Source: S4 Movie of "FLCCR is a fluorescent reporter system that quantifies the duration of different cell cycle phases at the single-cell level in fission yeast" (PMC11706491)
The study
The authors build a Schizosaccharomyces pombe strain with several fluorescent markers, so that cell cycle phases can be timed in single, unsynchronised cells, and combine this with measurements of cell growth and size.

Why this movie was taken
To follow active growth together with the cell cycle, the authors put CRIB-3GFP (white, a marker of active growth, at growing tips and septum) into the reporter strain in place of Sid2-GFP. The other markers are mCherry-Pcn1 (magenta, nuclear, punctate in S phase), mCherry-RitC (magenta, cell membrane) and SynCut3-mTagBFP2 (green, nuclear in mitosis, otherwise cytoplasmic). No mutation or drug under test is named. Asynchronous cells grow in minimal medium (EMM) at 30°C. Single panel; each frame is a maximum projection of a 3 µm stack (0.75 µm steps), one every 3 min for 10 h; a clock is printed top left. Scale bar 10 µm.

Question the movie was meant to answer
Where is the CRIB signal in each cell, and how does it relate to cell cycle stage and cell growth over time?

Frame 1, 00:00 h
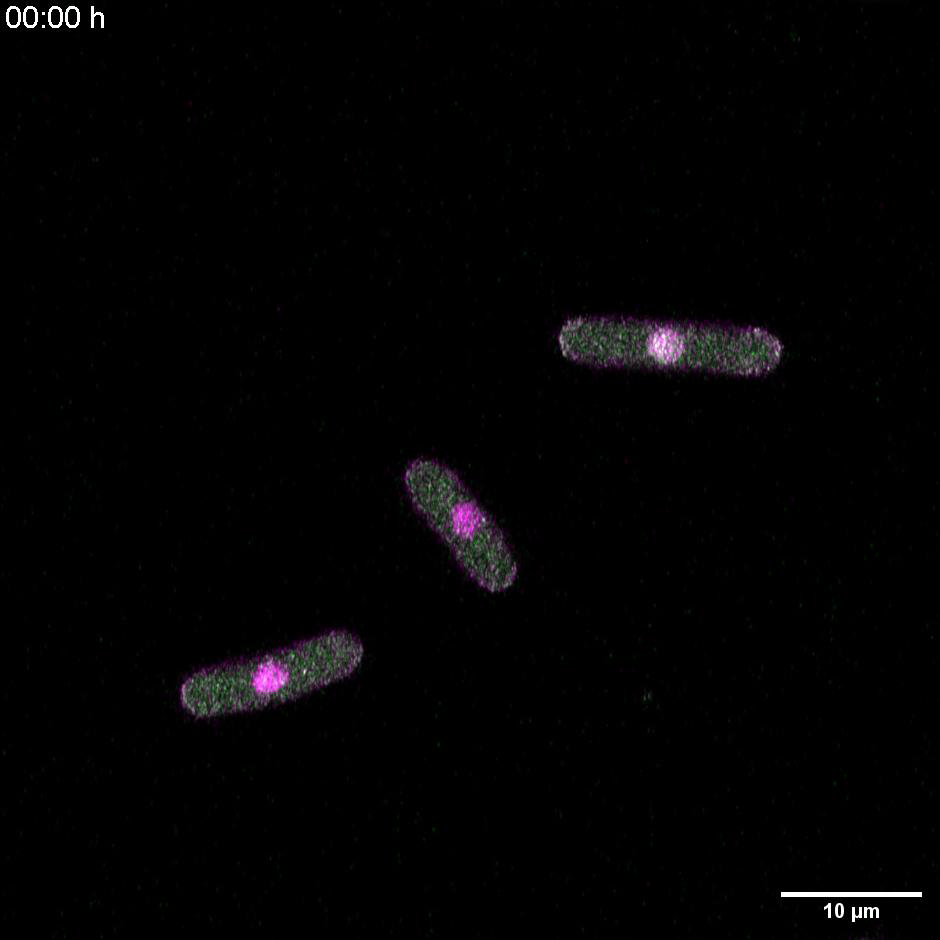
Fission yeast is a rod that grows only at its ends and divides by building a septum across the middle. Active Cdc42 GTPase marks where growth is directed. CRIB-3GFP binds Cdc42-GTP, so it reports polarity at tips and, later, at the division site. Nuclear Pcn1 (PCNA) gathers into replication foci during S phase, SynCut3 enters the nucleus in mitosis, and RitC outlines the plasma membrane, giving cell size. In other work, cells grow first from the old end, add the second end during G2 (NETO), stop elongating in mitosis and redirect Cdc42 to the septum. S phase usually overlaps septation. The movie asks how CRIB location follows these transitions in single, unsynchronised cells.

Three separate cells with one central nucleus each are at different stages. The longest, about 16 µm, has CRIB at both tips, indicating bipolar polarity, and its nucleus carries extra signal over Pcn1. That is probably SynCut3 import at mitotic entry, as its length suggests, although nuclear CRIB could contribute. The other two, roughly 12 and 13–14 µm, keep SynCut3 cytoplasmic and Pcn1 without distinct foci, consistent with G2. Their CRIB is weaker; the longer one shows it more clearly at one end. Growth itself cannot be judged yet.

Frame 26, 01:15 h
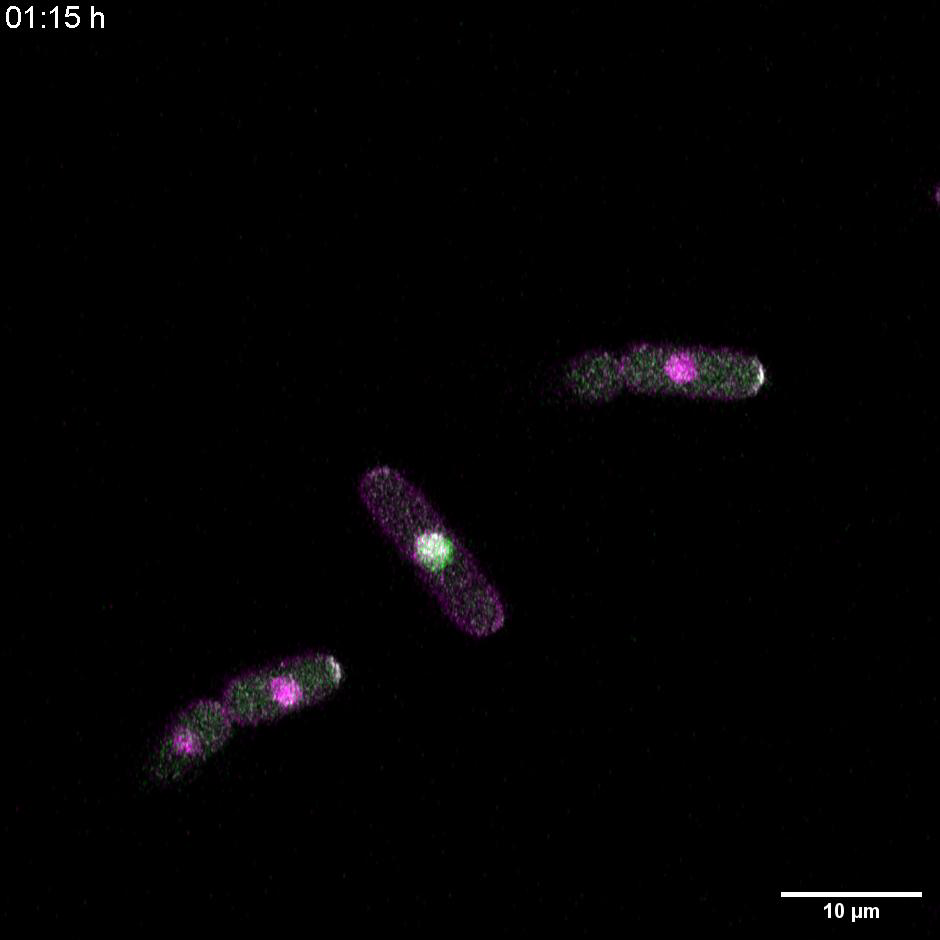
Each cell moves Cdc42 activity from its tips to the division site and back as it passes through mitosis. The longest cell had imported SynCut3 strongly by 00:06, confirming the suspected mitotic entry, while its tip CRIB faded. At 00:15, as its nucleus stretched, small CRIB spots already lay at the cortex on either side. It had two nuclei by 00:18 and a line across the middle by 00:24. Nuclear SynCut3 fell through anaphase but at 00:36 was still above interphase level. The lower cell followed about 10 min later, so it had been in late G2. Both then septated, and CRIB returned to the outer tips.

Now CRIB is strongest at the old end of one daughter in each pair, with little at its new end, as expected for monopolar growth before NETO. Their sisters tilt out of focus, so their CRIB cannot be compared. S-phase foci are not clear enough to time replication.

The middle cell lengthened from about 12 to 14–15 µm with CRIB at both tips, stronger at one. It has now imported SynCut3 and lost its tip caps, probably because mitotic kinase activity redirects the polarity machinery.

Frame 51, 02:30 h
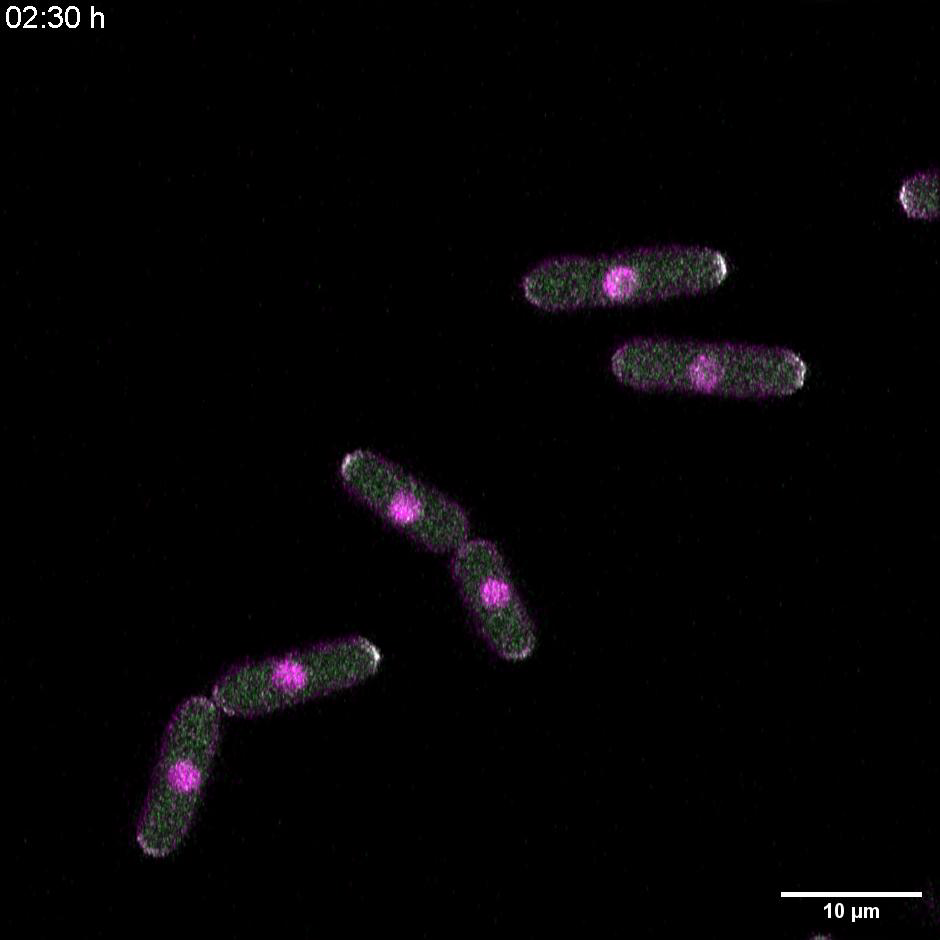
Cdc42 activity is driving elongation from mainly one end in these young cells, with signs that the second end is joining in. In the uppermost pair, the daughter followed since 01:15 grew from about 10 to nearly 14 µm. Most of this extension was at its CRIB-rich old end; by 02:18 its new end also carried weaker CRIB, consistent with NETO. Its sister separated and came into focus by 01:48, about 14 µm now, with CRIB likewise dominant at one end. Both lower daughters have reached about 12 µm, still with stronger old-end CRIB.

The middle cell completed the tip-to-septum-to-tip cycle: two SynCut3-positive nuclei by 01:24, CRIB across the middle by 01:39 while nuclear SynCut3 was still falling, then CRIB returning to the outer tips from about 02:06. Its daughters' Pcn1 looked patchy around septation, compatible with S phase but not proof.

In the uppermost pair, the sister's nucleus is gaining signal over Pcn1, possibly early SynCut3 import before mitosis, though its tips still have CRIB. The other daughter's nucleus looks paler only because its Pcn1 signal has dropped, perhaps through focus; it shows no added SynCut3 yet.

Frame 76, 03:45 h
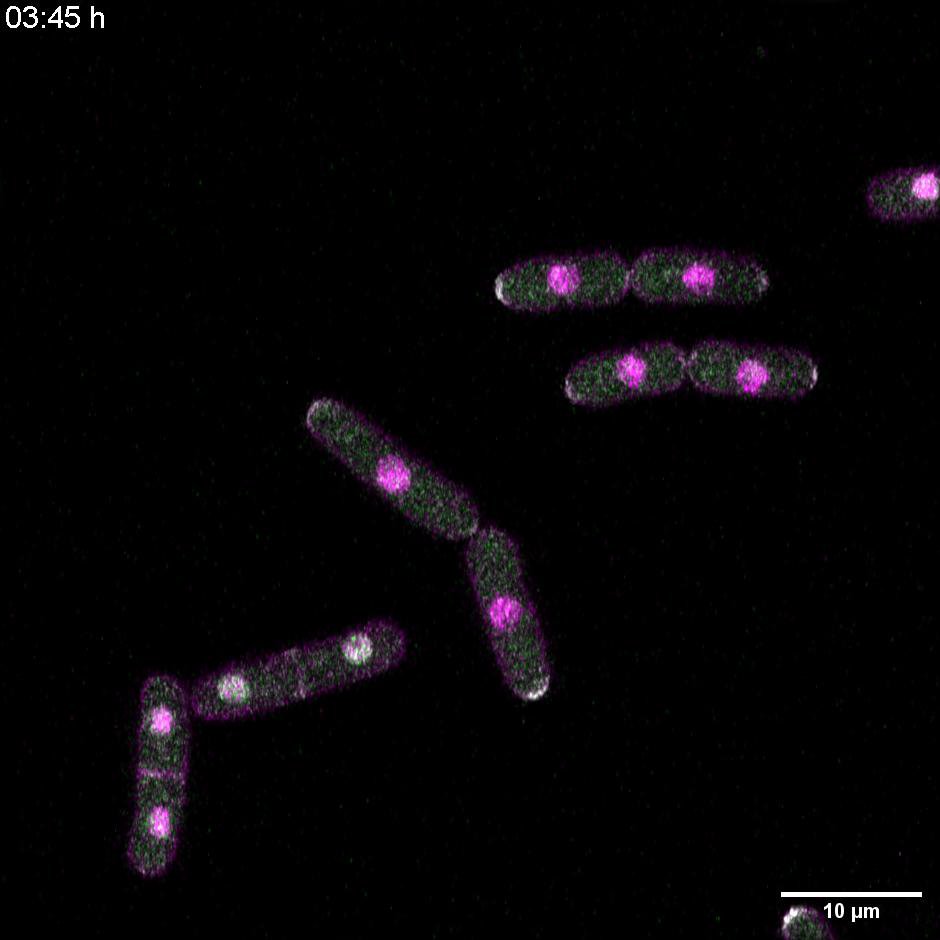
Four daughters from the first divisions now enter mitosis, about 2.5–3 h after their mothers did, and repeat the tip-to-middle-to-tip shift of Cdc42 activity. The uppermost cell had imported SynCut3 by 02:36 and lost tip CRIB by 02:42, stretched its nucleus at 02:45, then had two nuclei at 02:48 and CRIB at the mid-cell cortex. Its sister trailed by about 20 min: at 02:54 SynCut3 was entering while tip CRIB remained, and by 03:06 its tips were bare and its SynCut3 stretched along the axis, as in anaphase. Import therefore began before the tips were cleared. Both have constricted at the septum and regained CRIB at their outer, old ends.

The lower sisters began importing SynCut3 at about 03:09 and 03:24, and are now septating at about 14.5–16 µm. RitC membrane contributes to their septum lines.

The middle daughters, still interphase, each gained 3–4 µm, mainly at CRIB-rich old ends; the upper one's faint new-end CRIB hints at NETO.

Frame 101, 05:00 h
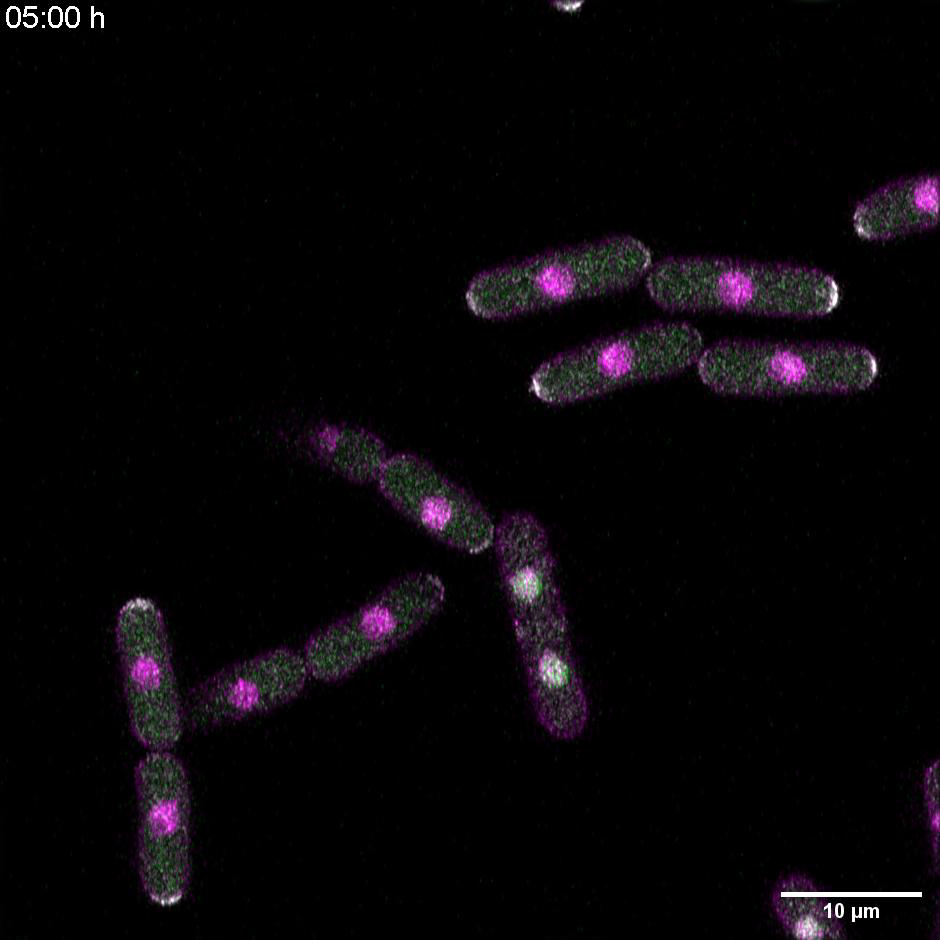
The newborn cells elongate while the two middle daughters stop and divide, again moving Cdc42 activity from tips to middle. These sisters, from one division, entered mitosis about 45 min apart. The upper one, already about 15 µm at 03:45, was importing SynCut3 by 03:57 and had bare tips by 04:09, two nuclei by 04:15 and a septum line by 04:27. The shorter one (about 13 µm then) kept growing, was importing SynCut3 at 04:45 and now, at about 16 µm, has two SynCut3-positive nuclei and CRIB patches at mid-cell. The delay fits size-dependent mitotic entry, which makes small cells wait, but one pair cannot prove it.

The four uppermost daughters each gained about 3.5 µm, with CRIB strongest at old ends. The two left-hand ones also gained weaker new-end CRIB, consistent with NETO; the others remain mainly monopolar.

The lower cells completed septation, and CRIB marks the outer ends of their in-focus daughters as they elongate.

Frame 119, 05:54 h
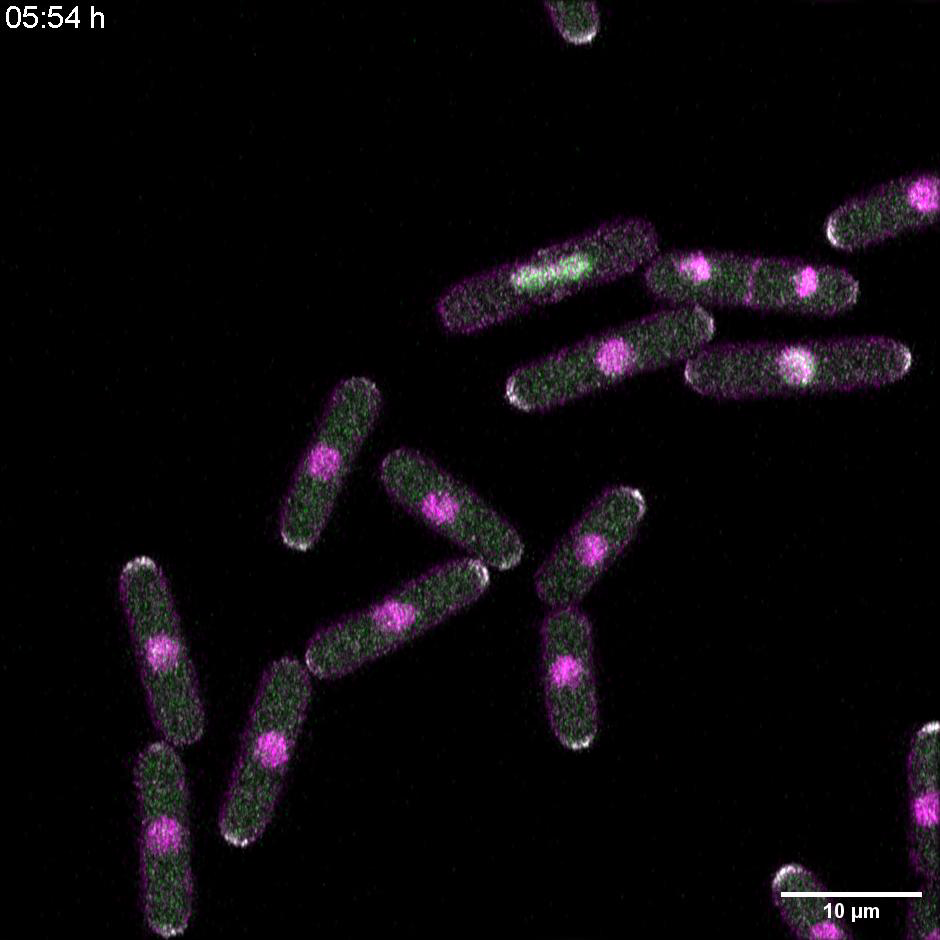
Three of the four uppermost sisters enter mitosis about 2.6–3 h after their mothers did, and they stagger the same handover of Cdc42 activity. The upper right cell imported SynCut3 by 05:18, was in anaphase with bare tips by 05:27, and now has a septum line and compact, uneven nuclear Pcn1, compatible with S phase. Its sister imported about 27 min later and is now in anaphase without tip CRIB. The lower right cell is importing SynCut3 while both tips still carry CRIB, again placing import before tip clearing. Its sister remains interphase at about 15.5 µm, longer than the upper right cell at entry (roughly 14.5 µm), so length alone does not predict entry sharply here.

The in-focus lower daughters each gained about 3 µm. In the clearest, the CRIB-rich old end advanced while the new end stayed nearly put, so extension happened where Cdc42 was active, a correlation rather than proof of cause. The middle cell cleared nuclear SynCut3, septated and split, and CRIB returned to its daughters' outer, old ends.

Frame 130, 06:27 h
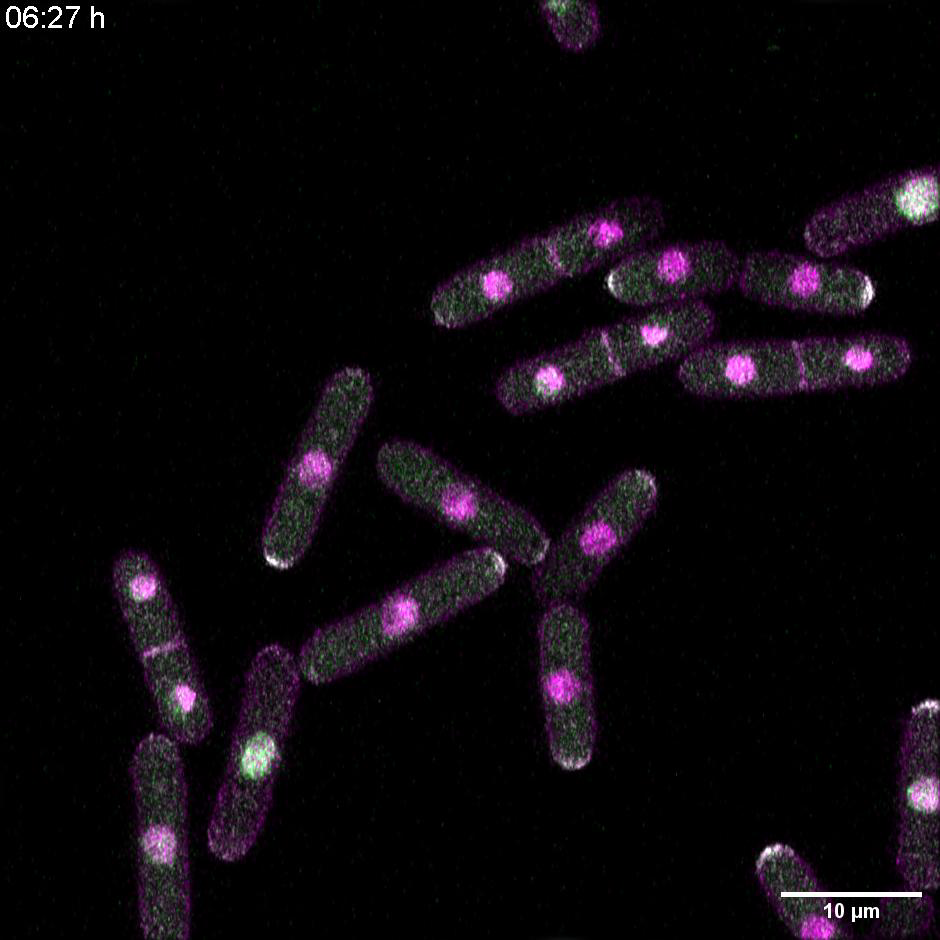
The second cycle of divisions finishes in the uppermost family and begins in the lower one, each cell again trading tip growth for septum building. The last interphase cell of the uppermost four was only minutes from division. It was importing SynCut3 at 06:00 with tip CRIB still present, had bare tips by 06:09, was in anaphase by 06:12 and had two nuclei by 06:15, and now has a septum line. The first of these sisters to septate has split, and CRIB built up at both daughters' outer, old ends from about 06:06–06:12. In the upper left pair weak tip CRIB has returned while the septum line is still intact, so growth polarity can resume before separation.

Among the lower cells, one entered mitosis by 06:00 at roughly 13.5 µm and has septated. Another, about 15.5 µm, now shows nuclear SynCut3 and bare tips, while its probable sister remains interphase at about 16.5 µm with CRIB strongest at one end. A fourth, at the colony's bottom left, has just begun importing SynCut3. Length at entry therefore varies; tilt, cell width or noise in the mitotic switch could contribute.

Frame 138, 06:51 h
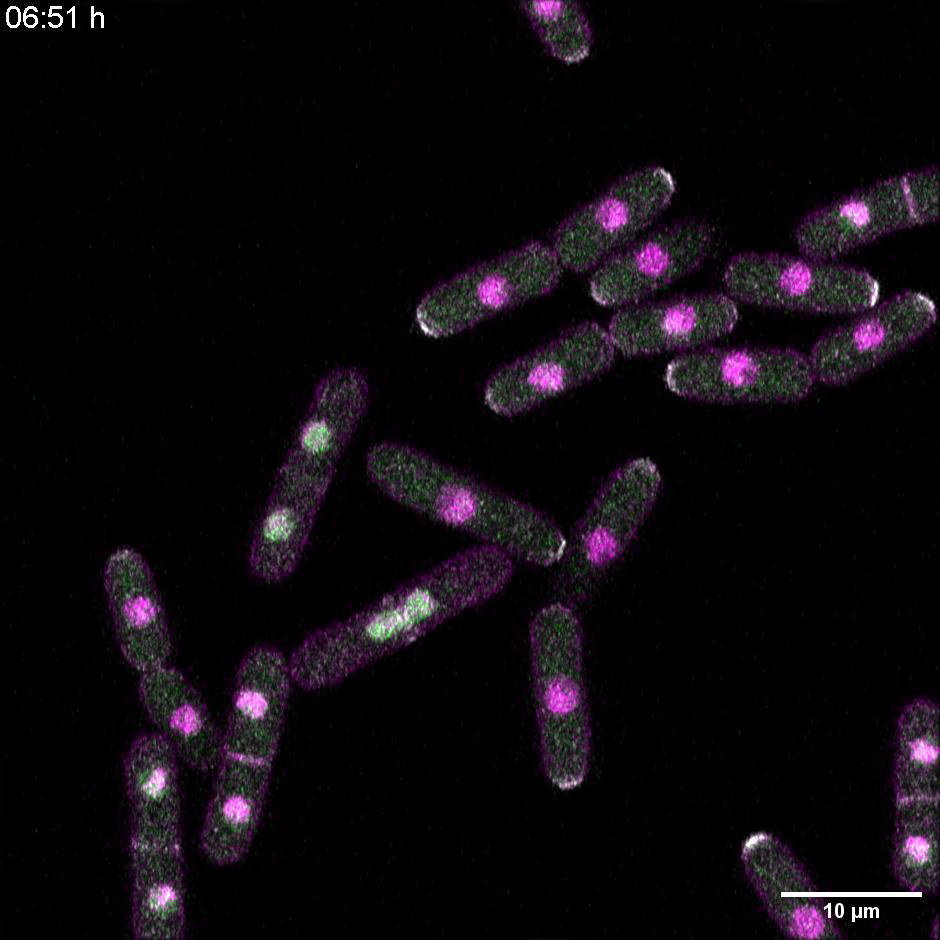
Entry into mitosis varies from cell to cell, but once started, the switch of Cdc42 activity runs on a similar schedule. The lower cell already in mitosis was in anaphase by 06:30 and had two nuclei by 06:33 and a septum line by 06:42. Its roughly 16.5 µm probable sister still had tip CRIB as SynCut3 entered around 06:39, and is now in anaphase with bare tips. The roughly 15 µm cell above did the same slightly earlier, and the bottom-left cell stretched its nucleus at 06:39 and now has a septum line. Each took about 11–12 min from import to anaphase.

In the uppermost family, the three remaining septated pairs have split, and CRIB has built up at most daughters' outer, old ends. In one pair CRIB stayed at the division site until separation, and its outer caps became strong only afterwards, so the order of septum clearing, separation and tip recovery is not fixed.

The other middle daughters remain interphase, each about 1 µm longer, chiefly at the CRIB-rich end in the two clearest.

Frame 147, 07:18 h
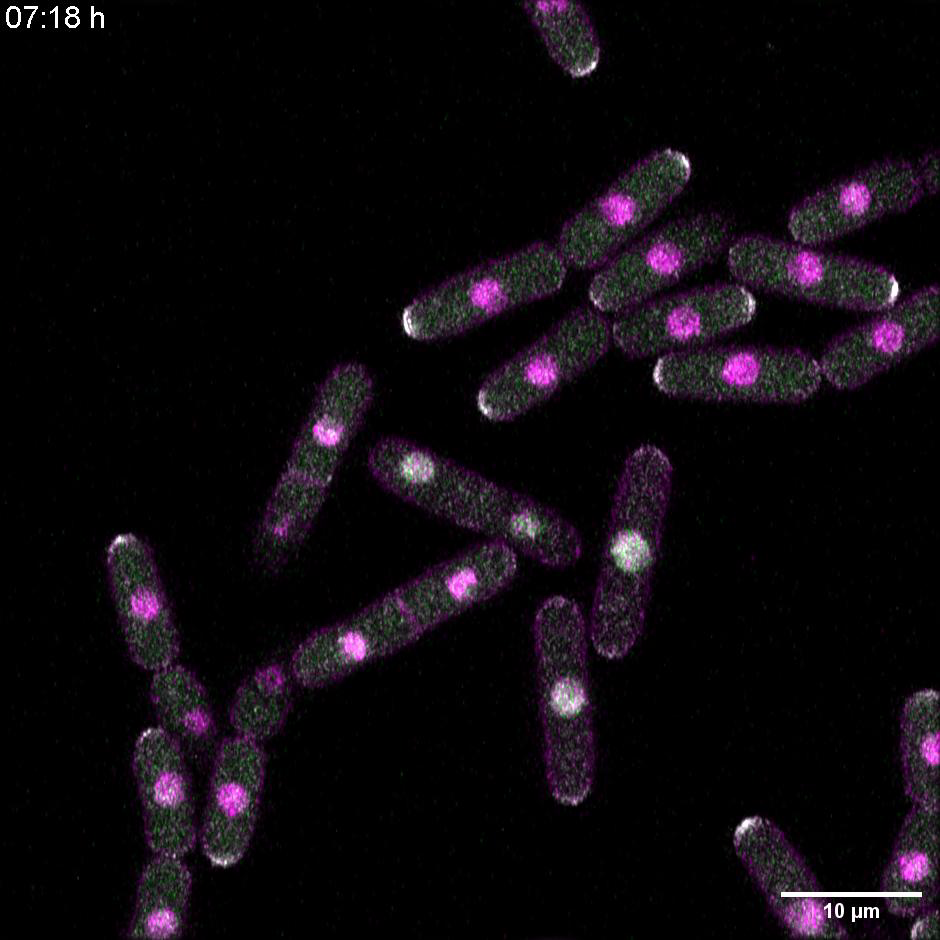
Three middle cells that were still growing at 06:51 now commit to mitosis, again withdrawing Cdc42 activity from their tips. In the oblique cell, the tip cap dimmed at 06:57–07:00 and partly recovered, so that dip was probably tilt. By 07:03–07:06 SynCut3 was strongly nuclear while some tip CRIB remained; the tips were bare by 07:09, anaphase was visible at 07:12, and two well-separated nuclei are present now. Clearing is therefore completed after SynCut3 import has begun. Mitotic kinase signalling probably drives both. Two neighbours, about 14.5 and 15 µm long, have just imported SynCut3 and keep only weak tip CRIB.

The cell in anaphase at 06:51 had mid-cell CRIB by 07:00 and a septum line by 07:06; its compact, uneven Pcn1 is compatible with S phase. Other lower septated cells have split, and CRIB marks the old ends of their in-focus daughters.

The uppermost daughters remain interphase; those measured most clearly have extended about 1 µm, mainly at CRIB-rich old ends.

